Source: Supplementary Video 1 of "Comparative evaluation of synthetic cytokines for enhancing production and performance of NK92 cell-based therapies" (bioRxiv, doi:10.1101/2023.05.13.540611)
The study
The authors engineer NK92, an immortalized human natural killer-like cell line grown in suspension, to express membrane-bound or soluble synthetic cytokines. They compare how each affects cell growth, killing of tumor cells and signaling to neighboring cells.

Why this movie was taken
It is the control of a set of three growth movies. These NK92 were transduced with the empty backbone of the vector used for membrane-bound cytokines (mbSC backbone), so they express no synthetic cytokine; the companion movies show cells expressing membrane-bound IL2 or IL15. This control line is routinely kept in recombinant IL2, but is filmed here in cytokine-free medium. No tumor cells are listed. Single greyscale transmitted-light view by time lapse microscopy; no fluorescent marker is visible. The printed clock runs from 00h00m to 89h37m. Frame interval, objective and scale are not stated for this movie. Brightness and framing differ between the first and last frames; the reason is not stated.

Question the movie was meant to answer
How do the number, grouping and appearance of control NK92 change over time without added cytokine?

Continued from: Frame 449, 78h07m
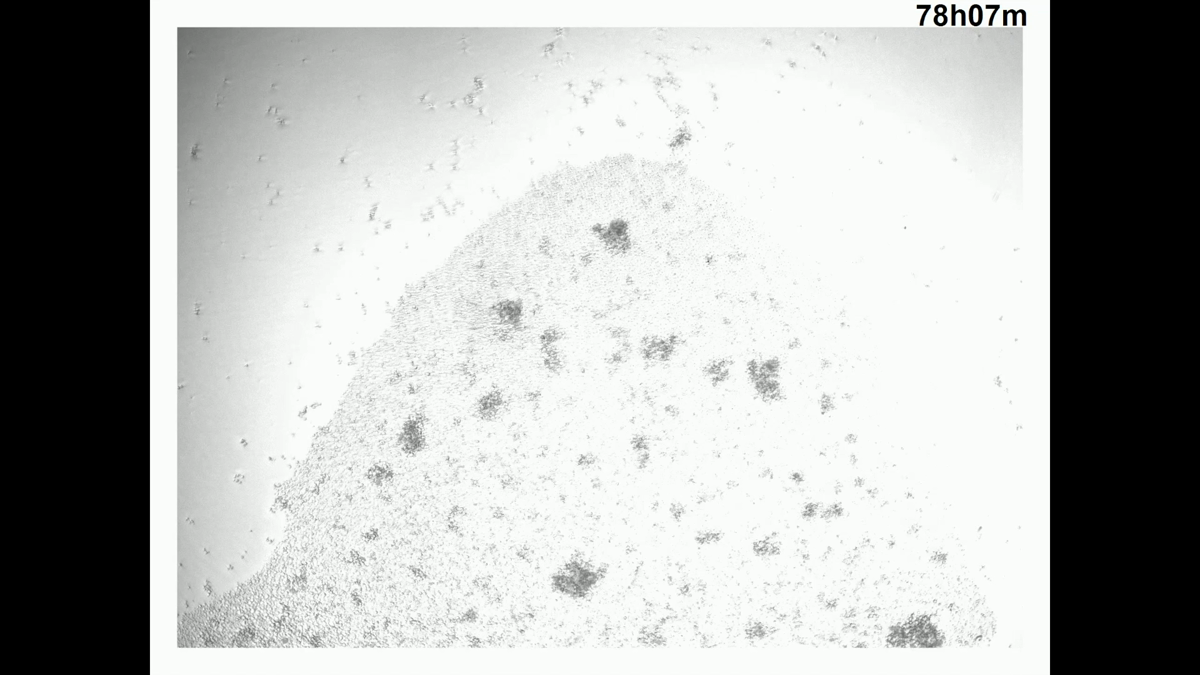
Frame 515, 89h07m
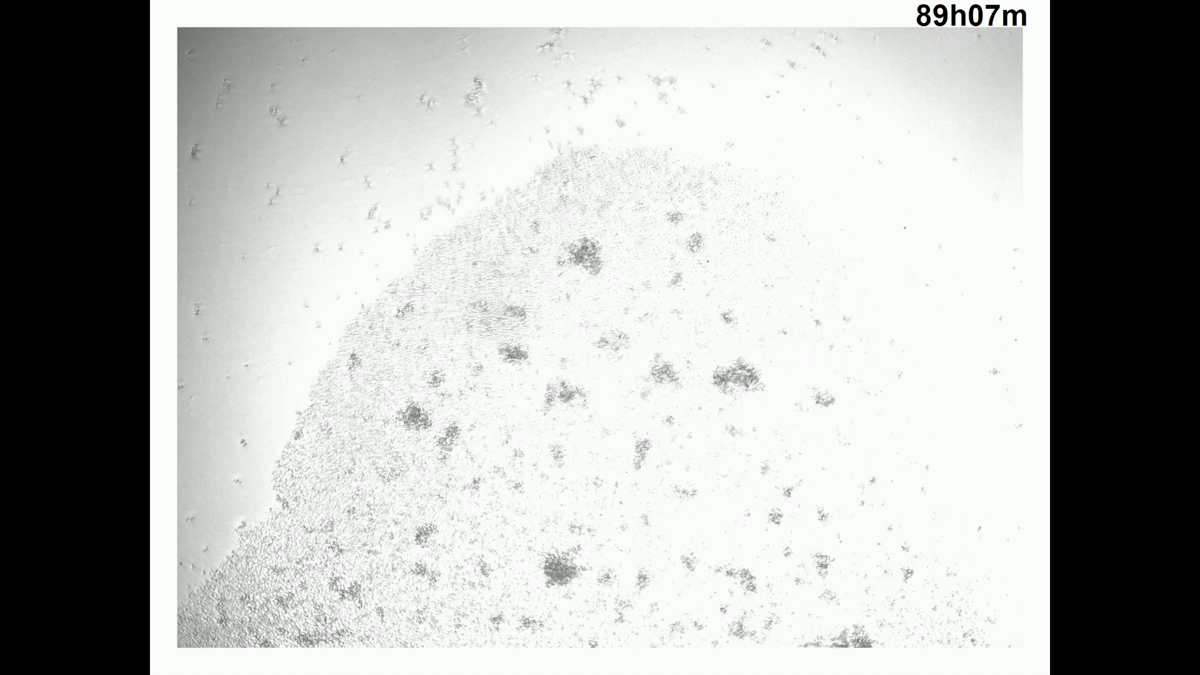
The control NK92 still reshape their aggregates at 89 hours without IL2, but the aggregates keep dwindling rather than expanding. The right-central and lower-central ones, both fully in view, have each lost about a third of their footprint since 79h, and the top one is somewhat smaller too. The right-central aggregate opened into two lobes by 83h37m, then drew into one elongated mass by 87h07m, while the lower-central one rounded up by 83h37m. Adhesion and probably crawling therefore work in what remains, with cells leaving on balance.

The sheet's left border bulged outward again and became smoother, so the narrowing I described at 78h07m was not lasting there. A small group outside its apex reached the border by 80h07m and lay inside by 81h37m, probably carried by currents. Cells within the sheet change places between half-hourly views, so it is a loose crowd rather than a bonded layer. The large lower-right aggregate drifted mostly out of view.

Many small chains outside the sheet kept their place for 11 hours without obvious enlargement. They could be quiescent, dying or simply stuck to the floor. Their stasis fits weak growth signalling, but shape cannot prove death.

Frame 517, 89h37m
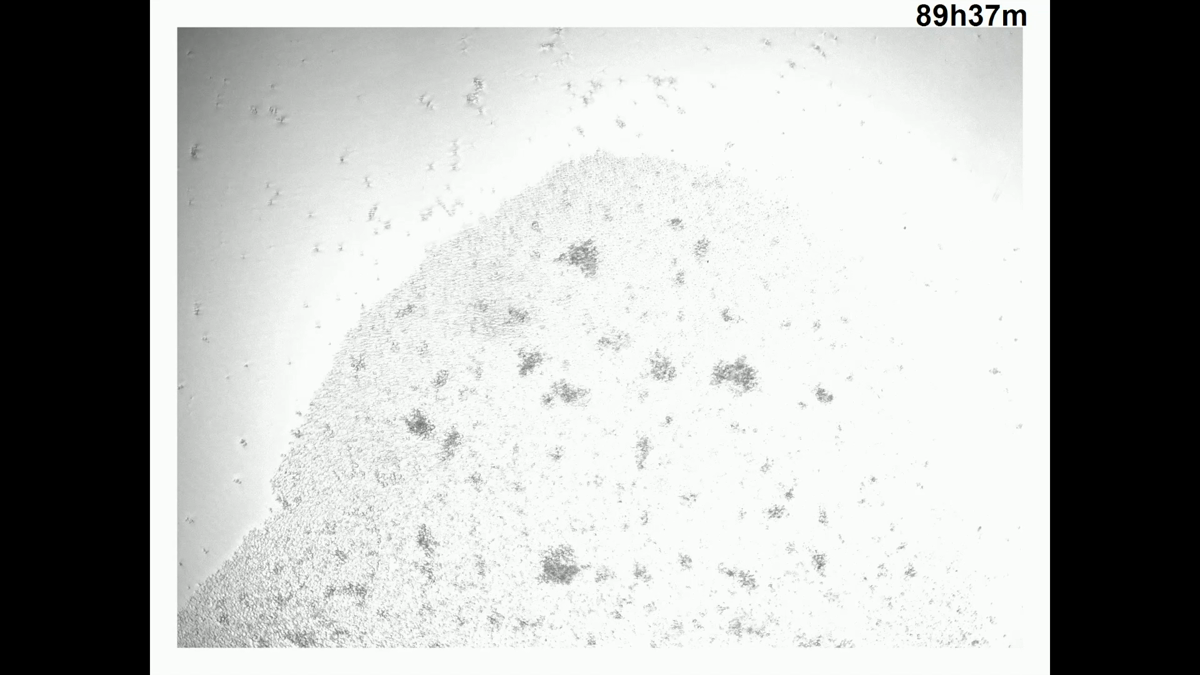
The control NK92 end the recording as a loose sheet with only small aggregates left, after almost 90 hours without IL2. Within this half hour the lower-central aggregate loosened into an open fringe on its upper side while keeping a dense core. The flattened aggregate near the centre turned oblique and shifted toward its lower-right neighbour without joining it, and another to the right became rounder. The large lower-right aggregate left view, so its loss is drift, not death. Most floor chains outside the sheet stayed put, although a small clump at upper left shifted or arrived.

Across the movie, dispersed cells clustered, consolidated until about 31h, then progressively gave their aggregates up. The top aggregate, in view throughout, fell to about a tenth of its peak footprint, and others shrank alongside it despite repeated rejoining. Individual contacts thus outlasted IL2 removal, but large-scale cohesion did not. From other work, NK92 without IL2 stop expanding and lose viability over days to weeks (PMC10086201, PMC10561086), which fits the lack of visible expansion. Drift prevents a count, and death cannot be judged without a viability marker.

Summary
NK92 cells normally rely on outside IL2, which signals through JAK1/JAK3 and STAT5 to sustain survival and division. These empty-vector cells had no replacement. Dispersed singles and short chains at 00h00m gathered into dozens of aggregates by 06h00m, then consolidated into fewer, larger ones by about 31h. Existing cells coming together explain this better than division. Adhesion, perhaps LFA-1 to ICAM-1, probably held them while they crawled.

From about 37h the process ran the other way. The top aggregate, always in view, shrank steadily to about a tenth of its peak footprint by 89h37m, and other aggregates shrank in parallel, while loose cells formed a broad, partly sharp-bordered sheet. Contacts stayed reversible throughout: aggregates opened, shed cells and tightened again, and some fused, at lower left around 46h, below the top aggregate by 56h10m and at lower right by 71h07m. Joining therefore persisted, but loss from aggregates outpaced it. Currents probably moved both sheet and aggregates.

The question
The movie answers this partly. Grouping is clear: dispersed cells (00h00m) became large aggregates (31h15m to 37h15m), then mostly small aggregates within a loose sheet (60h10m, 89h37m). Appearance also changed: compact masses became ragged or patchy, but many tightened again, so raggedness alone does not mark breakdown; lasting loss of size does.

Number is not answered. No obvious expansion appeared, which fits reports that NK92 without IL2 stop expanding and later die (PMC10086201, PMC10561086), but cells and aggregates crossed the field edges and overexposure hides cells centrally. Viability cannot be judged without a marker. The companion movies help: with membrane-bound IL2 or IL15, aggregate cover in single fields more than doubled between about 19 to 25h and 59h, while here it roughly halved. That contrast supports a need for cytokine, within the limits of one field each.

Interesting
First, aggregates exchange cells reversibly: the central group opened by 59h10m and tightened by 60h10m. This could reflect continual contact turnover, perhaps through integrins. I am confident of the cycles, less so of the cause. Mixing two dye-labelled populations, with LFA-1 blockade or actin inhibition, would test it.

Second, the aggregates shrink progressively, which drift alone cannot explain because the same aggregates can be followed as they dwindle. Fading IL2 signals might weaken cohesion, but the membrane-bound IL15 cells also disperse after about 78h, once densely grown, so dispersal is not specific to cytokine lack. My confidence in shrinkage is high, in its cause low. Whole-well imaging with and without IL2, alongside phospho-STAT5, surface LFA-1 and viability staining, would separate these.

Third, the sheet's cells change places between half-hourly views, while nearby floor chains largely keep theirs for 11 hours. Weakly attached cells may be crawling or swept together while others stick, perhaps because they are dying or quiescent. The difference is clear; its cause is uncertain. Tracer beads would measure flow, and annexin V and EdU would compare the two populations.

